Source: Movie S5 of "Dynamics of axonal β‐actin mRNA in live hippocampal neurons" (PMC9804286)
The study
The authors culture hippocampal neurons from newborn MCP × MBS mice, in which endogenous β-actin mRNA is labelled with GFP, and track single mRNA particles in live axons and dendrites to learn how the mRNA moves and where it localizes.

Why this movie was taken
It belongs to the part that compares mRNA motion in different parts of the axon (shaft, boutons, filopodia); this one is the shaft example. No drug treatment is mentioned. The only marker is MCP-GFP bound to β-actin mRNA (up to 48 GFPs per mRNA), so an mRNA appears as a small spot over fainter background fluorescence. The single grayscale panel appears contrast-inverted (signal dark). Imaging was by HILO microscopy with a 150× objective, one frame every 3 s; the printed clock runs from 00:00 to 22:30 (min:s). No scale bar is visible. Axons were generally isolated from cell bodies in a microfluidic device, though the caption does not say so for this movie.

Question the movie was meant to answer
How do β-actin mRNA particles move in the axon shaft over many minutes, and does their motion depend on time or position?

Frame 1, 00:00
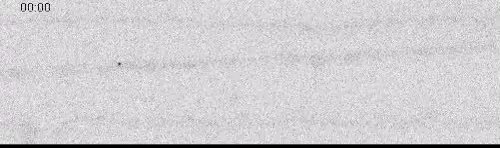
The axons here probably carry only a few β-actin transcripts at any time: the one clear mRNA spot lies on the middle of three faint, roughly parallel processes, with no comparable spot on the other two. Each spot is an endogenous β-actin mRNA particle coated with many MCP-GFP molecules. The faint signal tracing the processes probably comes from unbound MCP-GFP in the axoplasm, plus some autofluorescence.

A neuron makes this mRNA in its nucleus and must deliver it far down a thin process, where local translation can supply actin for growth, branching and presynaptic remodelling. In other work, RNA-binding proteins such as ZBP1 recognise the transcript's 3′ UTR zipcode and package it into particles. Kinesin and dynein can haul such particles along microtubules, between periods of confined diffusion or tethering.

The movie asks how those modes share out in the shaft: whether a particle runs, reverses, jiggles or stays docked, and whether that depends on when or where it is. The compact spot lies within the shaft, consistent with one particle that barely moved during the exposure. A single frame cannot show whether it is anchored, diffusing locally or pausing between runs, nor which direction leads to the soma.

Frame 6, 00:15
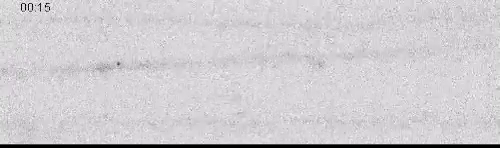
The β-actin mRNA particle stays confined to one short stretch of the axon shaft, making small steps back and forth without a sustained run. It drifts slightly one way over the first 6 s, steps back by roughly its own width by 00:09, then partly recovers, so its net displacement by 00:15 is close to zero. Motor-driven RNA particles in neurons commonly move at about 1 µm/s, so continuous transport would have carried it many spot-widths away.

The particle is probably diffusing within a small space or held on a flexible tether. Actin, microtubules or a stationary organelle could provide the anchor, but none is labelled. Short, opposing motor pulls could look similar at 3 s sampling. The reversal argues against a completely rigid anchor, although 15 s cannot separate lasting docking from a pause. Diffuse signal beside the particle looks stronger at 00:15, but it fluctuates between frames and is not evidence of a second mRNA arriving.

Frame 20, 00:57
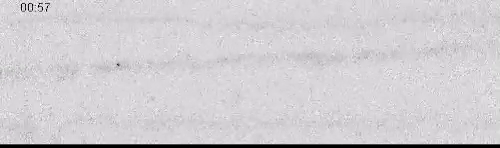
The axon holds its β-actin mRNA particle at the same site in the shaft for another 42 s, which makes lasting tethering more likely than a brief pause between short runs. The particle shifts by less than its own width. Its largest excursion along the axon, at 00:51, is undone by 00:57, so the steps do not add up to travel in either direction.

A spot this small is close to the diffraction limit, about 0.3 µm. Even slow free diffusion of 0.01 µm²/s would typically carry an mRNA particle nearly 1 µm along the axon in this time. The particle is therefore probably held by a slightly flexible anchor or caged in a small pocket of cytoskeleton. Docking could keep the transcript available for local actin synthesis, but MCP-GFP does not report translation. The spot flickers without a lasting loss of signal, and no other mRNA clearly enters the shaft.

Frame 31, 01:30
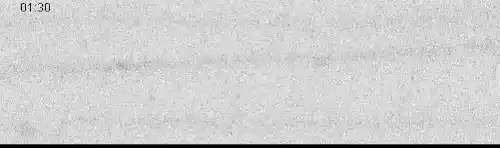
The β-actin mRNA particle remains confined to its short stretch of shaft, but within that stretch it shows slightly more freedom. It steps back by about its own width at 01:03, then creeps the other way until 01:24, ending roughly one spot-width from where it was at 00:57. That is far too slow and too short for a sustained motor run, and it fits a particle wandering within a small cage or on a loose tether, or an anchor that itself shifts slightly.

Its signal also becomes weaker and more spread out, partly re-sharpens at 01:18, then blurs again. The mRNA is probably moving in depth across the axon, or jiggling during the exposure. Bleaching of MCP-GFP could add dimming, but would not by itself broaden the spot or let it recover. By 01:30 only a faint smudge marks the site; the whole image is noisier then, so this is not evidence that the mRNA left or was degraded. No matching spot appears elsewhere along the shaft.

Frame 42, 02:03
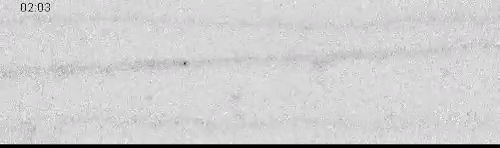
The β-actin mRNA particle escapes its confinement and moves along the shaft in bursts. It is a sharp spot near its old site at 01:36, creeps away, then advances in the same direction without a reversal. Two 3 s steps of about 1.6 µm (01:45–01:48 and 01:51–01:54) stand among steps of about 0.6 µm, and the particle nearly stops after 02:00. The other axonal landmarks stay put, so the whole axon is not sliding.

The particle covers more than 20 spot-widths, nearly 7 µm if the spot is about 0.3 µm wide, averaging 0.25 µm/s and peaking near 0.5 µm/s. Runs of β-actin mRNA in hippocampal dendrites average about 1 µm/s [PMC10946522], so a motor is probably pulling in short bursts separated by slower stretches, or the particle rides a slow-moving organelle. A chance diffusive excursion is much less likely given the consistent direction and the speed. With polarity unknown, neither kinesin nor dynein can be assigned.

The earlier docking was therefore reversible, and the faint signal at 01:30 was not loss of the mRNA. The spot fades again at 01:57 and recovers by 02:03, so it probably shifts in focus or blurs as it moves.

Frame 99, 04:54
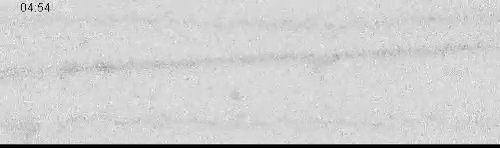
The β-actin mRNA particle completes a long stop-and-go trip and then docks again. From 02:03 to 03:57 it covers about 16 µm in the direction of its escape, with no backward step larger than the localization jitter. It runs in four bursts (about 02:09–02:24, 02:36–02:54, 03:03–03:21 and 03:39–03:51), reaching 0.5 µm/s within a burst and nearly standing still for 6–18 s between them. The longest of these pauses, 03:21–03:39, falls beside the diffuse patch on the shaft, although the particle keeps to the shaft's midline there.

This pattern strengthens the case for a motor that engages, stalls or lets go, and engages again, over diffusion, which would include reversals. Pauses bring the average down to about 0.14 µm/s, close to the 10–11 µm/min reported for RNA granules in retinal axons [PMC5563073].

From 03:57 the particle is confined about 2 µm beyond the patch, apart from a brief excursion of about 0.6 µm around 04:12. The patch is probably a small swelling, because a thin side process about 2–3 µm long rises faintly from it through this interval, and local anchors there could explain the pause. By 04:54 the spot is faint, probably from defocus or jiggling; loss of the mRNA cannot be inferred.

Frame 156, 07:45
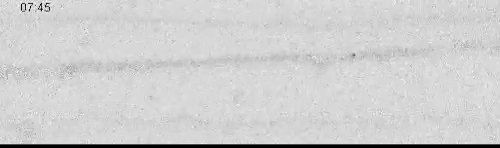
The thin side process on the axon, probably a filopodium, becomes stronger and longer, while the β-actin mRNA particle hops past it and docks again in the shaft. The particle barely moves until 05:24, advances about 1.5 µm (five spot-widths) in its earlier direction by 05:39, then holds to within about its own width until 07:27. It slips back about 0.8 µm by 07:36 and regains half of that by 07:45. Its return to a sharp spot confirms that the mRNA was not lost at 04:54. Stops at separate shaft sites, with a short move between them, suggest that anchoring is reversible and not unique to one place.

The process now reaches about 4 µm from the patch at its longest, which supports reading the patch as a protrusion base. It flickers from frame to frame, but its average signal persists, so the gap at 07:45 is a lapse in visibility and not a full retraction. Actin polymerisation typically drives such growth, and local synthesis from nearby mRNA could contribute, but the tracked particle never enters the process, and translation is not reported. A small mark lies near its tip for several frames around 06:15; it could be a swollen tip or a faint second mRNA.

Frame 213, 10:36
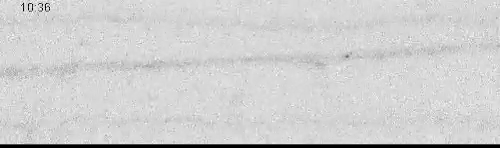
The axon keeps its β-actin mRNA particle confined at the new shaft site, where it has now stayed for nearly five minutes since its last hop. The particle slips back toward the protrusion base by 08:33, holds there until 09:30, moves forward about 0.5 µm by 09:39, then drifts back to the same place by 10:36. Its whole range is about 0.8 µm, whereas free diffusion at 0.01 µm²/s would typically carry it nearly 2 µm over this interval.

This resembles its confinement before the long trip, so the particle has probably returned to a caged or loosely tethered state. Its two resting places, about 0.5 µm apart, may be neighbouring anchors. Weak opposing motor pulls remain possible. The dimming around 08:00–08:12 is reversed by 08:42, probably a change in focus.

The protrusion base persists, and so does the probable filopodium: it is faint in any one frame, but its signal through 09:15–10:36 extends 4 µm or more, so it has not withdrawn. A broad patch of signal farther back along the shaft is present from about 09:00 and is clearest around 10:00–10:36; it is too diffuse to identify as a second mRNA.

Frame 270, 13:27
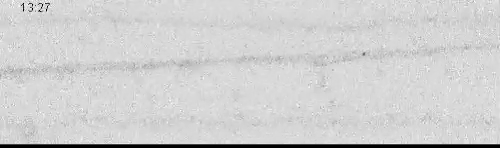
The β-actin mRNA particle leaves its confinement again, but now it shuttles along a short stretch of shaft instead of travelling one way. It is still at its old site at 11:12, advances about 1.6 µm by 11:33, then reverses sharply, covering about 2.7 µm in the 9 s to 11:54 and ending nearer the protrusion base. It holds there until 12:30, returns to its old site by 12:39, stays until 13:00, and reaches its earlier forward position by 13:18.

Taken together, these opposing steps spread like diffusion at about 0.03 µm²/s, roughly tenfold more mobile than during its confinement, so a looser cage or partial release from a tether would explain most of them. The reversal at 11:45–11:54 is faster than the rest, about 0.3 µm/s, and may be a brief motor pull in the direction opposite to the long trip. The particle dwells at three places and returns to two of them within less than its own width, which hints at preferred docking sites, but the range is small enough for chance.

The probable filopodium persists as a faint process throughout, strongest around 11:00–11:30, and the particle does not enter it.

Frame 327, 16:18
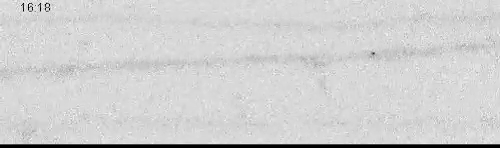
The β-actin mRNA particle keeps shuttling along the shaft, then hops past the forward limit of its earlier wandering and settles. It slips back about 1.5 µm by 14:21, makes smaller opposing moves until 15:36, then advances about 1.6 µm in the 6 s to 15:42. It creeps only slightly farther by 16:18, ending about 1 µm beyond its 13:27 position.

Before the hop its spread fits slow diffusion at roughly 0.01 µm²/s. The hop could still be a chance excursion, and a brief motor pull is equally plausible. The steady position afterwards suggests that an anchor caught the particle. Its dimming between 13:54 and 14:18 is reversed by 14:24, so the mRNA was not lost.

A second, blurred signal enters this axon from the far end of the visible shaft at about 13:30, lingers there, and by 15:54 has come about 2.4 µm closer, opposite to the long trip. It is probably another β-actin mRNA lying out of focus, still more than 10 µm from the tracked one.

The probable filopodium remains faintly present throughout, although single frames lose it. The tracked particle stays in the shaft, so the process is not receiving this transcript.

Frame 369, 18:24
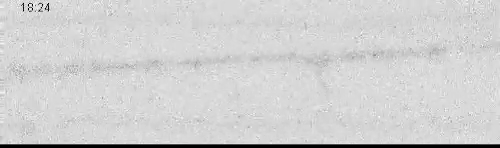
The axon holds its β-actin mRNA particle again, at the site reached after the last advance. The particle stays mostly within its own width through 18:00, with brief excursions of slightly more, whereas free diffusion at 0.01 µm²/s would typically carry it about 1.4 µm in that time. It has probably been caged or tethered at another stretch of shaft, which favours switching between confined and mobile states, with anchors available at several places.

The mRNA spot weakens after 18:00, but a mark remains at the same site. It becomes broader as it dims, and its total signal barely changes, so it is more likely out of focus or jiggling than bleached, departed or degraded.

The blurred second signal farther along the shaft stays in place, roughly 10 µm from the tracked particle, until about 17:48 and is then no longer distinct, so it has either moved or left the focal plane.

The probable filopodium is at its longest here, about 5 µm around 17:00, and is fainter by 18:24. A speck near its tip at 17:00 appears once, while the tracked particle is still in the shaft. It could be a brief second mRNA or noise, and does not show delivery of this transcript.

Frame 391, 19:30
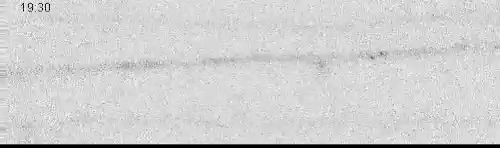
A second β-actin mRNA particle reaches the one the axon is holding and passes it. The held particle stays at its shaft site as a weak mark through 18:57 and sharpens from 19:00, so the earlier fading was defocus or jiggling, and this confinement has lasted more than three minutes.

At 19:15 a compact spot lies about 1.3 µm farther along the shaft than the held particle, toward its edge. By 19:18 it is half as far away, the two overlap as one broad spot until 19:27, and at 19:30 two sharp spots stand about 1 µm apart, the newcomer now on the protrusion side. It has thus moved about 2 µm in 15 s, past the held particle in a neighbouring lane. Fainter traces 4–5 µm farther out between about 18:54 and 19:06 suggest that it came from the far end of the visible shaft, where a blurred second signal lay earlier, though that link is not continuous.

A split of one multi-transcript particle is unlikely, because the second spot is already separate on the far side before the overlap.

The probable filopodium flickers, clear at 19:09 and lost within 9 s while its base persists. Such quick changes fit swaying out of focus better than retraction.

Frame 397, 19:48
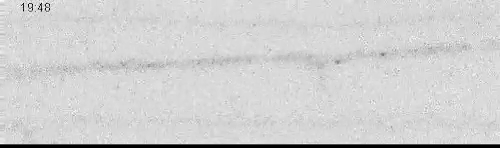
The axon now carries two well-separated β-actin mRNA particles that behave differently within the same stretch of shaft. The particle followed from the start stays within about its own width at its old site, so it is still tethered or caged. The newcomer runs on toward the protrusion base at every 3 s step, about 0.3–0.5 µm per step until 19:39, then 0.7–0.9 µm.

It covers about 3.7 µm in 18 s, roughly 0.2 µm/s, opposite to the first particle's long trip. Such a steady direction favours a motor over diffusion, so this axon probably supports transport both ways. The newcomer keeps to one edge of the shaft while the held particle sits near the midline, so it may be running on another track. The held particle is as bright as it was before the encounter, which argues against it having split to release the other. Motion therefore depends on each particle's binding state as well as on place and time.

The probable filopodium reappears several micrometres long within 3 s, too fast for actin growth, which supports swaying into focus. Neither mRNA enters it.

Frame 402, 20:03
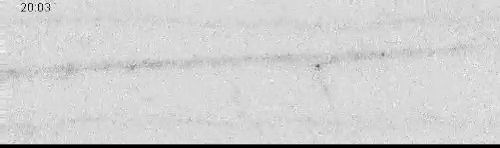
The axon's mobile β-actin mRNA particle slows to a near stop at the root of the probable filopodium. It keeps the same direction at every 3 s step, advancing steadily by about 0.5 µm until 19:54, then by successively smaller amounts until 20:03, roughly 2.1 µm in all. It has now run nearly 6 µm since 19:30 without a visible reversal, and nearly 8 µm since it first appeared as a sharp spot at 19:15, which strengthens the case for a motor. The slowing suggests the motor stalled or released its cargo, or the particle met an anchor or crowded cytoskeleton.

The particle also moves sideways, from near the shaft's edge to about 0.9 µm off its midline, and settles in the swelling where the process emerges. The first particle paused at this same point along the axon on its outward trip, but stayed on the midline. The newcomer could be captured by actin at the base, where translation could supply the protrusion, but neither is labelled. It has not entered the process, which sways and flickers, and 6 s cannot separate docking from a pause.

The held particle stays within its own width, so the two still differ in binding state.

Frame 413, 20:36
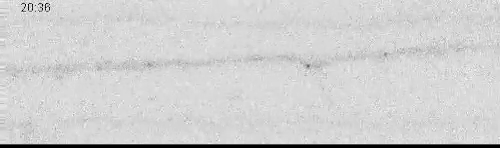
The β-actin mRNA particle at the root of the probable filopodium pauses for about 12 s and then makes a short further hop. It barely moves until 20:15, steps about 0.55 µm by 20:18 in the same direction as before, creeps slightly farther by 20:24, then stays within its own width to 20:36. Pauses around a short hop fit a motor that re-engages briefly, but a net shift of about 0.8–1 µm is also within reach of slow diffusion or a slip between nearby anchors.

The particle remains well off the shaft's midline and now sits at the far edge of the diffuse patch, which extends from it back to the root. It is probably held within this small swelling, where actin could retain it, though actin is unlabelled here. In another axon filmed in this study, labelled F-actin fills a similar swelling from which processes arise, and a β-actin mRNA stays confined inside it.

The process looks fainter after 20:24 but can still be followed, and the mRNA never visibly enters it. The first particle shifts by about 0.4 µm at 20:06 and then stays put, so it is still probably anchored.

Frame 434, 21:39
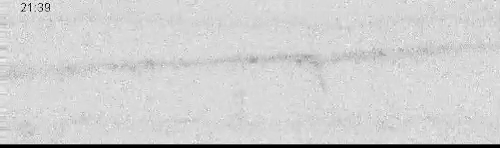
The β-actin mRNA particle lingers in the small swelling, then moves back into the axon shaft instead of following the probable filopodium. It slips about 0.6 µm toward the root by 20:51 and wanders over roughly 0.9 µm there through 21:24, still in the swelling. By 21:27–21:30 it has moved nearly 1 µm the other way and about 0.5 µm sideways toward the shaft's midline, and it holds there to 21:39. Its stay near the protrusion, about 85 s in all, was therefore reversible. The exit resumes the direction of its return run, so a motor may have re-engaged, but slow diffusion could cover this distance too.

A broader patch of signal about 5 µm ahead on the shaft is strong at 21:39. It had already been building while the particle sat in the swelling, so it is not this particle; it may be a swelling filling with unbound MCP-GFP or an mRNA out of focus.

The probable filopodium is clear again, about 2–4 µm long, without the particle visibly entering. The first particle hops back about 0.4 µm at 20:54 and is indistinct around 21:03–21:12, then is visible again near the same site, so it is probably still anchored.

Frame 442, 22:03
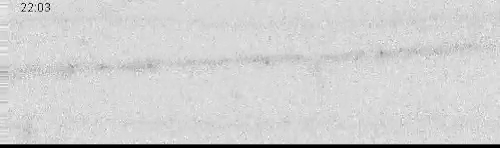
The β-actin mRNA particle has left the swelling and resumes its return along the axon shaft, in short bursts separated by near-stops. It stays near its last position through 21:42, jumps about 1.7 µm by 21:45, hardly moves until 21:54, then advances about another 1.6 µm to 22:03. It never visibly reverses.

The average, about 0.16 µm/s, is close to that of the earlier runs and again suggests a motor that pulls briefly and then stalls or detaches. Slow diffusion could perhaps cover 3.5 µm in rare cases, but the repeated direction, matching the earlier return run, makes it unlikely. The diffuse patch ahead stays where it was throughout, and the particle comes to rest about 1.4 µm short of its centre.

The first particle stays sharp and within its own width, probably still anchored, so motion in the same axon differs by particle. The probable filopodium flickers and is barely visible by 22:03, though its signal persists across these frames, as the mobile mRNA moves away from it.

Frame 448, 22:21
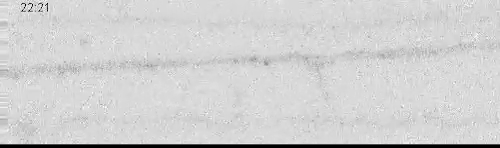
The mobile β-actin mRNA particle stops again, at the shaft site it reached by 22:03. It stays within about its own width through 22:12, becomes indistinct at 22:15–22:18, and is a compact spot at the same site by 22:21, slightly off the shaft's midline and beside the diffuse patch. The motor has probably detached or stalled, and a local anchor may hold the mRNA near the axon's edge. Slow diffusion at 0.01 µm²/s would typically shift it only about 0.6 µm in 18 s, so this interval favours holding only weakly and cannot separate docking from a pause.

The first particle remains at its site on the other side of the protrusion base, but blurs by 22:21, probably through defocus or jiggling. The probable filopodium shows full length within 3 s at 22:12, fades, then returns, again favouring sway through focus over regrowth. Neither mRNA enters it. So far, runs and stops of both particles suggest reversible binding, with no steady trend over time.

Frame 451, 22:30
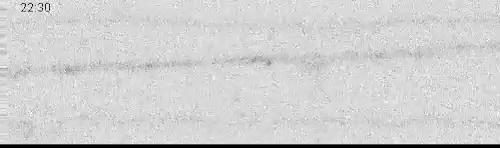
The axon keeps its mobile β-actin mRNA particle at the same shaft site to the end, about 27 s after its last run. The particle is weaker at 22:24, sharp again by 22:27, and has shifted by about its own width toward the protrusion base at 22:30. Slow diffusion at 0.01 µm²/s would typically move it about 0.7 µm over the whole stop, so holding is somewhat more likely than before, but a pause before another run remains possible.

The first particle is hard to pick out in the last single frames, but a weak spot remains at its site through this interval, so it is probably still anchored where it has been for nearly seven minutes, give or take half a micrometre or so. The probable filopodium is faint at 22:30, consistent with its earlier flicker.

Across the movie, β-actin mRNA switches between confinement, local wandering and probable motor-driven runs in both directions, with no steady trend over time. Stops occur at several shaft sites. Both particles paused where the protrusion arises, but two particles cannot establish preferred positions.

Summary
A neuron supplies its axon with β-actin mRNA so that actin can be made locally. Here the axon carried very few visible transcripts, and each switched between being held and moving. One MCP-GFP-labelled particle stayed confined in the shaft until about 01:36, then travelled one way until 03:57, covering about 23 µm at 0.16 µm/s, in bursts of up to 0.5 µm/s separated by pauses, probably hauled by a motor. It stopped about 2 µm past a small swelling, hopped 1.5 µm by 05:39 and was confined until 11:12. It then shuttled over about 3 µm, mostly as diffusion at 0.01–0.03 µm²/s would allow, until a hop at 15:42, after which it was held to the end, apart from shifts of about half a micrometre. A second particle, probably a blurred signal first seen at the far end of the shaft at 13:30, came alongside at 19:15, passed the held one, and ran nearly 8 µm the opposite way by 20:03. It stayed in the swelling until about 21:24 and left in short bursts, stopping at 22:03. A probable filopodium flickered but persisted on the swelling, and neither tracked mRNA visibly entered it. Distances assume a spot about 0.3 µm wide, since there is no scale bar.

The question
The movie answers this partly. β-actin mRNA in this shaft alternates between confinement (00:00–01:33, 05:39–11:12, 15:45 to the end for the first particle), local wandering (11:12–15:42) and directed runs both ways (01:36–03:57 for the first particle; 19:15–20:03 and 21:42–22:03 for the second). Motion changes over time, but with no steady trend: confinement and runs recur. Position alone does not set behaviour, because at 19:15–19:30 one particle ran past another that stayed held. Both particles paused at the swelling, 18 s on the midline for one and about 85 s off it for the other, and the first particle returned to some stopping places, which hints at local anchors. Two particles cannot establish preferred sites. Axon polarity is unknown, so neither direction can be called anterograde, and 3 s sampling hides anything faster.

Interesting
1. A moving mRNA passed a held one in the same shaft (19:15–19:30) without dislodging it, running along the shaft's edge. It was a separate particle, not a fragment: it was visible on the far side first, and the held spot lost no brightness. Confidence is high in the crossing, moderate in the earlier history of the newcomer. Two-colour labelling of microtubules and mRNA would show whether they use different tracks.

2. The second mRNA left the shaft's midline and stayed in the swelling at the filopodium base (20:00–21:24), then left. In retinal axons, RNA granules dock at sites where protrusions emerge [PMC5563073]; here the filopodium was already present, so this stay did not trigger it. Actin may capture transcripts there for local translation. Confidence in the stay is high, in capture low. Labelled actin, latrunculin and a translation reporter such as SunTag, over many particles, would test it.

3. Runs averaged about 0.15–0.2 µm/s, similar to RNA granules in retinal axons (10–11 µm/min) [PMC5563073] but well below the roughly 1 µm/s runs of β-actin mRNA in dendrites [PMC10946522]. Pauses explain part of this, yet even the fastest steps reached only 0.5 µm/s. The mRNA may be pulled intermittently or ride a slow organelle; RNA granules do associate with endosomes in axons [PMC6333918]. Confidence is moderate. Faster imaging with labelled endosomes or lysosomes, and kinesin or dynein inhibition, would separate these.

